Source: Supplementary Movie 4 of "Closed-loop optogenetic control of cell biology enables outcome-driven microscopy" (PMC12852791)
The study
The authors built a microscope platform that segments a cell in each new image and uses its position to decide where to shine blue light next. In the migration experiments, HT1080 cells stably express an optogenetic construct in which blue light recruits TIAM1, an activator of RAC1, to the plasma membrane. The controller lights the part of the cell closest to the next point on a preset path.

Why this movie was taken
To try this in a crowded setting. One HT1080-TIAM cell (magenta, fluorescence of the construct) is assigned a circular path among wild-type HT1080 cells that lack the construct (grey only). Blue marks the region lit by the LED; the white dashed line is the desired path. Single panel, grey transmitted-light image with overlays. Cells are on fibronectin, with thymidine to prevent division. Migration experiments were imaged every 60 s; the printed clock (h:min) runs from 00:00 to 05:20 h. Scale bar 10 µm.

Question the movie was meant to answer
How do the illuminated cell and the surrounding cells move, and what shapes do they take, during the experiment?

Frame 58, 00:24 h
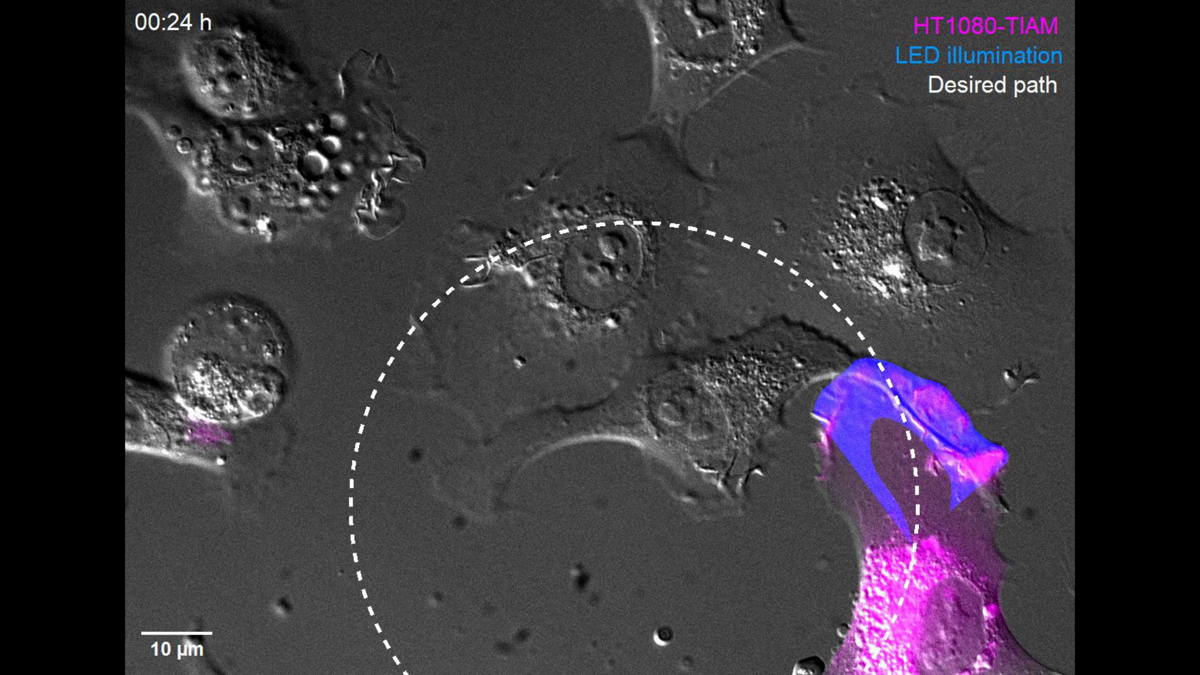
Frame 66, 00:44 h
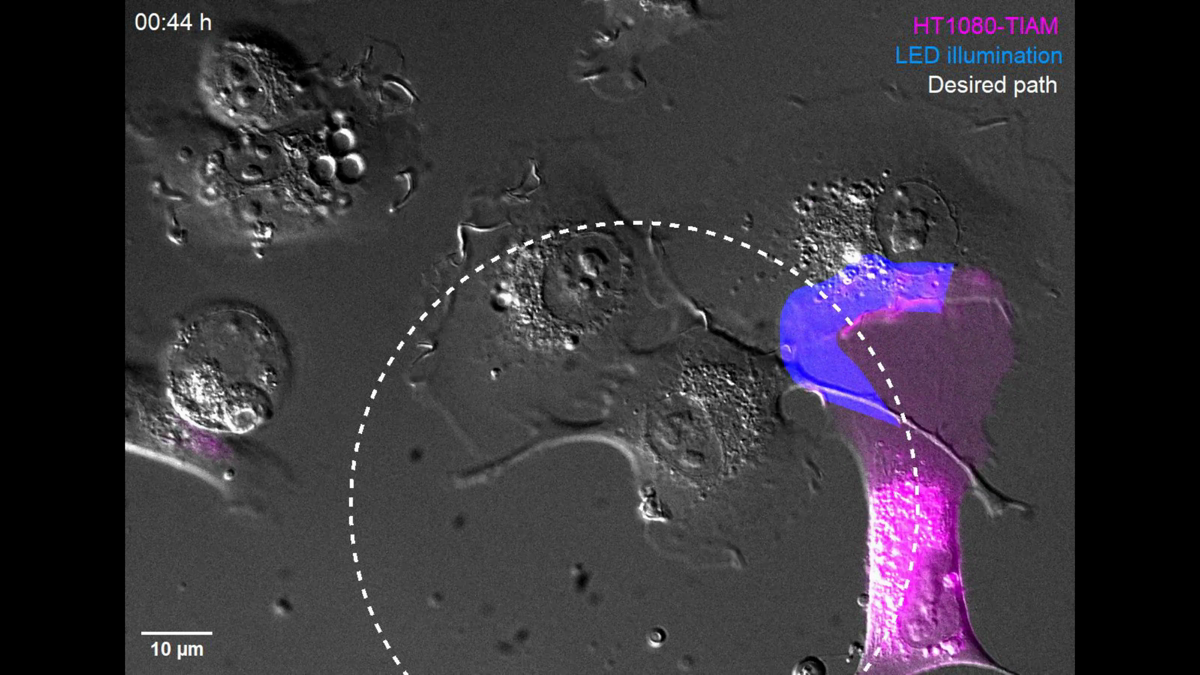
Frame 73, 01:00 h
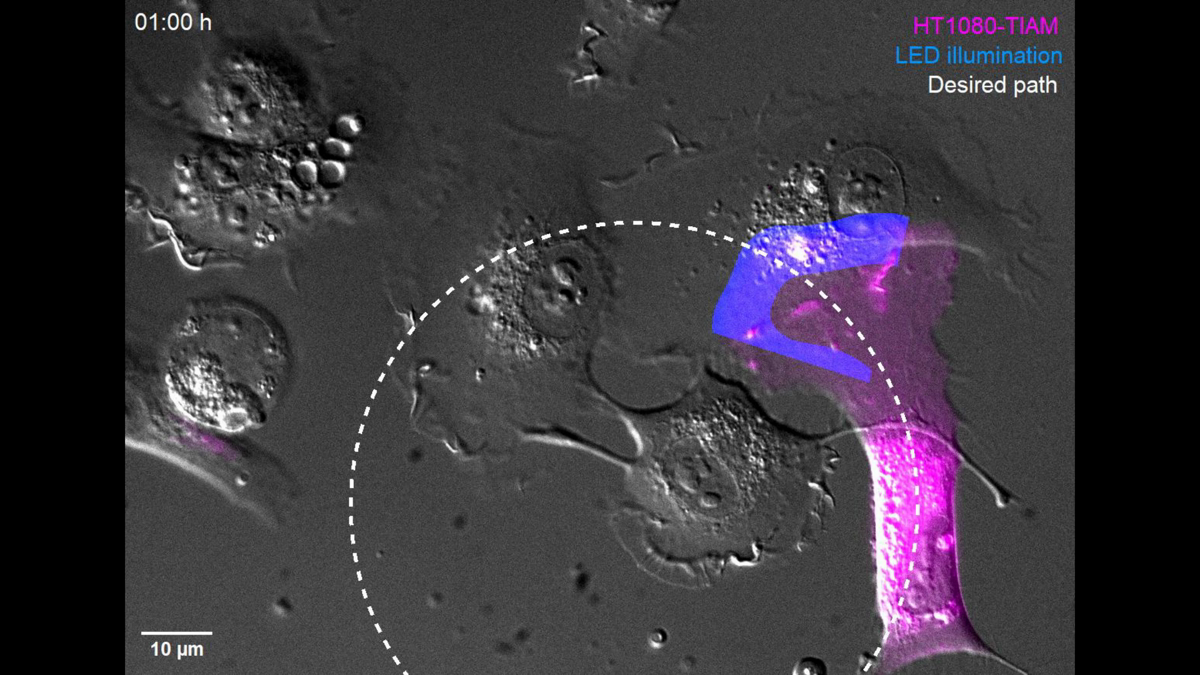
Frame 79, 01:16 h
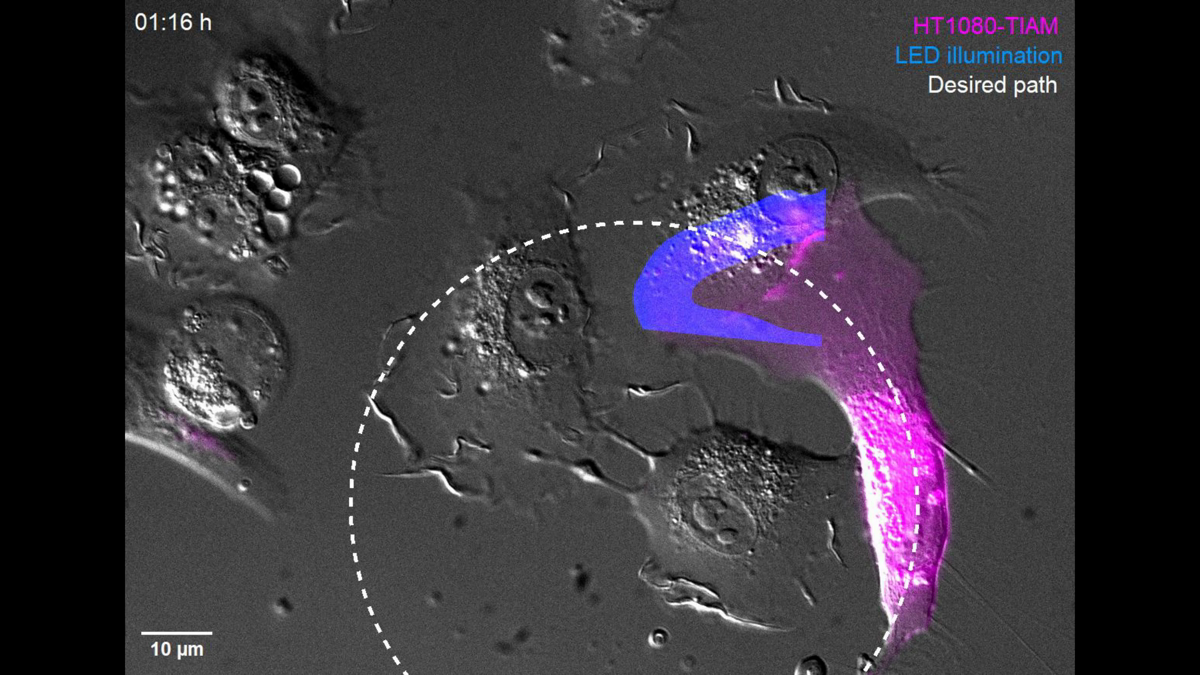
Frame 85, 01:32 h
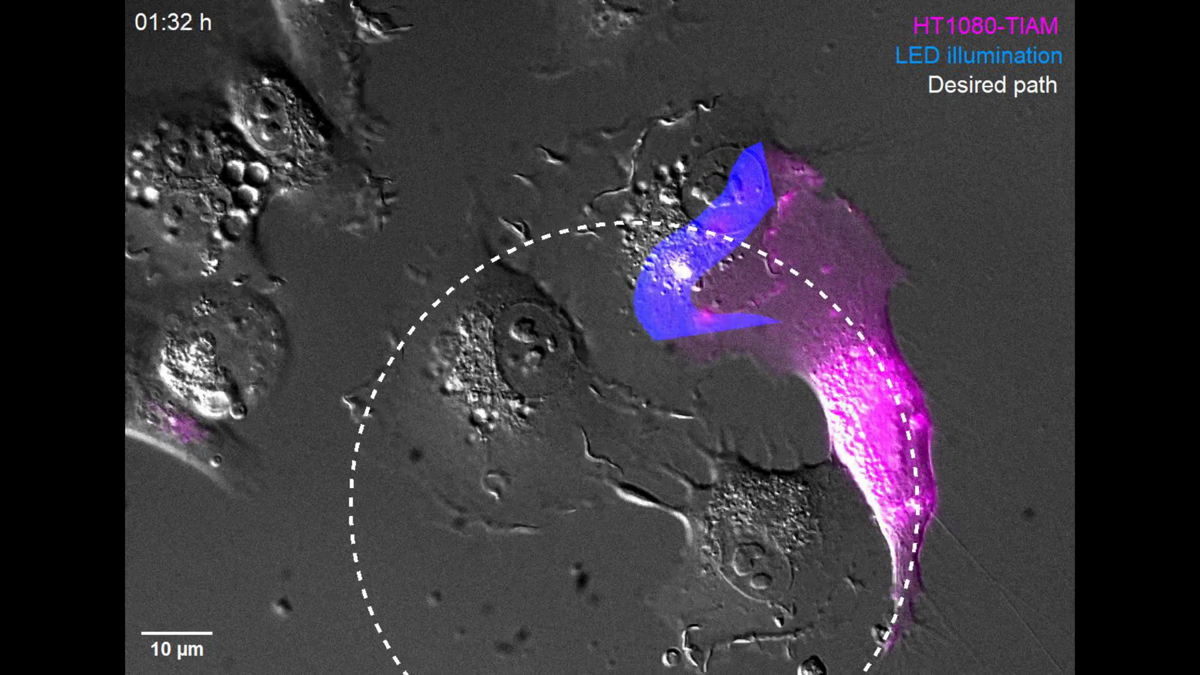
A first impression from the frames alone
A wild-type cell without the construct speeds up on contact and travels with the guided cell around the arc for about three hours. Seen in frames: this cell's nucleus moved about 5 µm in 20 min while contact was forming (00:24-00:44). It then moved about 9-11 µm per 16 min once overlapped (00:44-01:48). It stayed just ahead of, or within, the lit front and turned in the same sense as the path until about 03:44. Inference: steering one RAC1-driven cell may also steer a neighbour that cannot respond to the optogenetic signal. Possible routes are pushing, traction on its rear, or contact stimulation of locomotion. The notes discuss pushing versus crawling interval by interval, but not the speed-up at contact or the long shared course. Alternatives are coincidence, a cell already turning that way, or a direct effect of blue light on this cell.

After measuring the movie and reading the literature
Light-guided cell may chase an unresponsive neighbour
In one movie, one neighbour that lacks the light-sensitive construct moved faster for about 70 minutes after a light-guided cancer cell slid into it and stayed ahead of or overlapped by that cell until about 3 h 45 min, but there is no control, two of three other tracked neighbours also sped up then, and the paper already outlines this cell and says it was influenced.

The experiments that would show steering are missing: a reversed path, an unlit guided cell, the light alone, and force measurement. What follows is one neighbour of one guided cell in one movie.

The event is there. With duplicates removed and drift excluded, the neighbour's nucleus moved at 17 µm/h before 32 min and 38 µm/h from 40 to 112 min, a ratio of 2.1 (1.8-2.6 for an assumed 4 px placement error). A second landmark, the perinuclear spot, rose only from 26 to 33 µm/h, so part of the rise is the nucleus shifting inside the cell. The cell was already drifting leftward. What changed at contact was its vertical motion, from toward the guided cell to away from it. The guided front reached its lamella at about 16-28 min, and that lamella then withdrew, leaving fibres.

For 100 min the neighbour kept 29-37 degrees ahead of the lit patch. The guided lamella then overlapped its nucleus, almost fully at 192 min, with no overlap from 240 min. Its speed then was about 19 µm/h. It was on the path radius only from about 120 to 180 min, so "around the arc" overstates the shared course.

Several results count against steering. Two of three other tracked neighbours also sped up in the same window, one going the opposite way; the third has no early baseline. Neither of the two is a clean control: the guided cell crosses the arm of one, and contact of the other's thin edge cannot be excluded. Speeds of the pair are not positively coupled, and the neighbour's heading precedes the guided cell's. It was slower while overlap was greatest. Blue light on the neighbour shows no simple dose relation but is not excluded.

The best reading is a retreat on contact followed by a chase, with crowd rearrangement contributing. Cause and mechanism are inferred. None of the four other movies inspected offers a repeat or control.

The source paper already outlines this cell in Fig. 2c and states that contact and movement of the controlled cell influence it. Withdrawal and turning on contact are well known. The loose end is that HT1080 cells are reported not to repel one another; whether a RAC1-driven partner changes that would need many paired collisions, lit and unlit. This is largely a measured version of a published panel.

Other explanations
Probabilities overlap because several can act together.
1. Existing course or coincidence (about 30%). FOR: leftward motion before overlap; A's heading agrees best with the guided body's heading 40 min later (0.92, against 0.73 at zero lag), the limit of the lags tested; A keeps turning downward after overlap ends. AGAINST: lamella retreat and vertical reversal fall at the contact. The lag result is weak because any cell ahead on an arc leads in heading.
2. General crowd rearrangement or field-wide motility (about 30%). FOR: B and C speed up in the same window. AGAINST: neither is contact-free. C's arm is crossed by the guided front and partly lies under the LED; B adjoins A, and contact of B's thin lamella with the guided cell cannot be excluded. So they are not clean controls either way.
3. Direct blue light on A (about 10%). FOR: 13-73% of A's nuclear disk is lit at sampled times from 48 to 160 min, and onset of speed-up is near onset of lighting. AGAINST: the heaviest lighting (73%, 144 min) coincides with about 20 µm/h, the fastest motion with 20-51%. B's and C's nuclei were unlit but their thin edges may not have been, so they do not exclude this.
4. Passive pushing or towing (about 12%). FOR: steady angular lead. AGAINST: A ruffles at its front, leaves fibres, and the guided lamella overlaps rather than butts. No force data.
5. Nuclear repositioning inside the cell (contributes). FOR: 2.2 fold for nucleus against 1.3 for the spot.

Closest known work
Nearest: PMC12852791, the source paper (passages and Fig. 2c opened): same cell, same qualitative claim. Left as new: only timing and speeds of one cell, and the retreat of its facing lamella.
PMC6589087 (opened): HT1080 cells accelerate away from HaCaT cells but in HT1080-HT1080 collisions keep going toward the partner. Same line and DIC nucleus tracking; differs in having no RAC1-driven partner.
PMC5482063 (opened): osteoblast protrusions collapse about 6 min after osteoclast contact and cells turn away, speed unchanged; optoPlexin in the lit cell mimics it. Same collapse and turn; here the unlit cell retreats and its nucleus speeds up.
PMC4398973, PMC5988567 (abstracts only): forces and adhesions in contact inhibition. PMC7012813 (abstract only): chase-and-run model.
Two searches for a light-driven cell steering an unresponsive neighbour found no direct match; the search covers open papers' titles and abstracts only.

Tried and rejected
Drift and duplicate frames rejected as causes. Speed cross-correlation of A and the guided cell: largest positive value 0.25, and -0.70 at the longest lag with A later, so it does not support coupling. Heading lag: confounded by the arc. Light dose: no simple dose relation, not excluded. Using B and C as contact-free controls: rejected after checking their edges. Semi-automatic A track departs up to 18 px from hand positions, so hand positions are the main numbers. Other movies as controls: unsuitable.

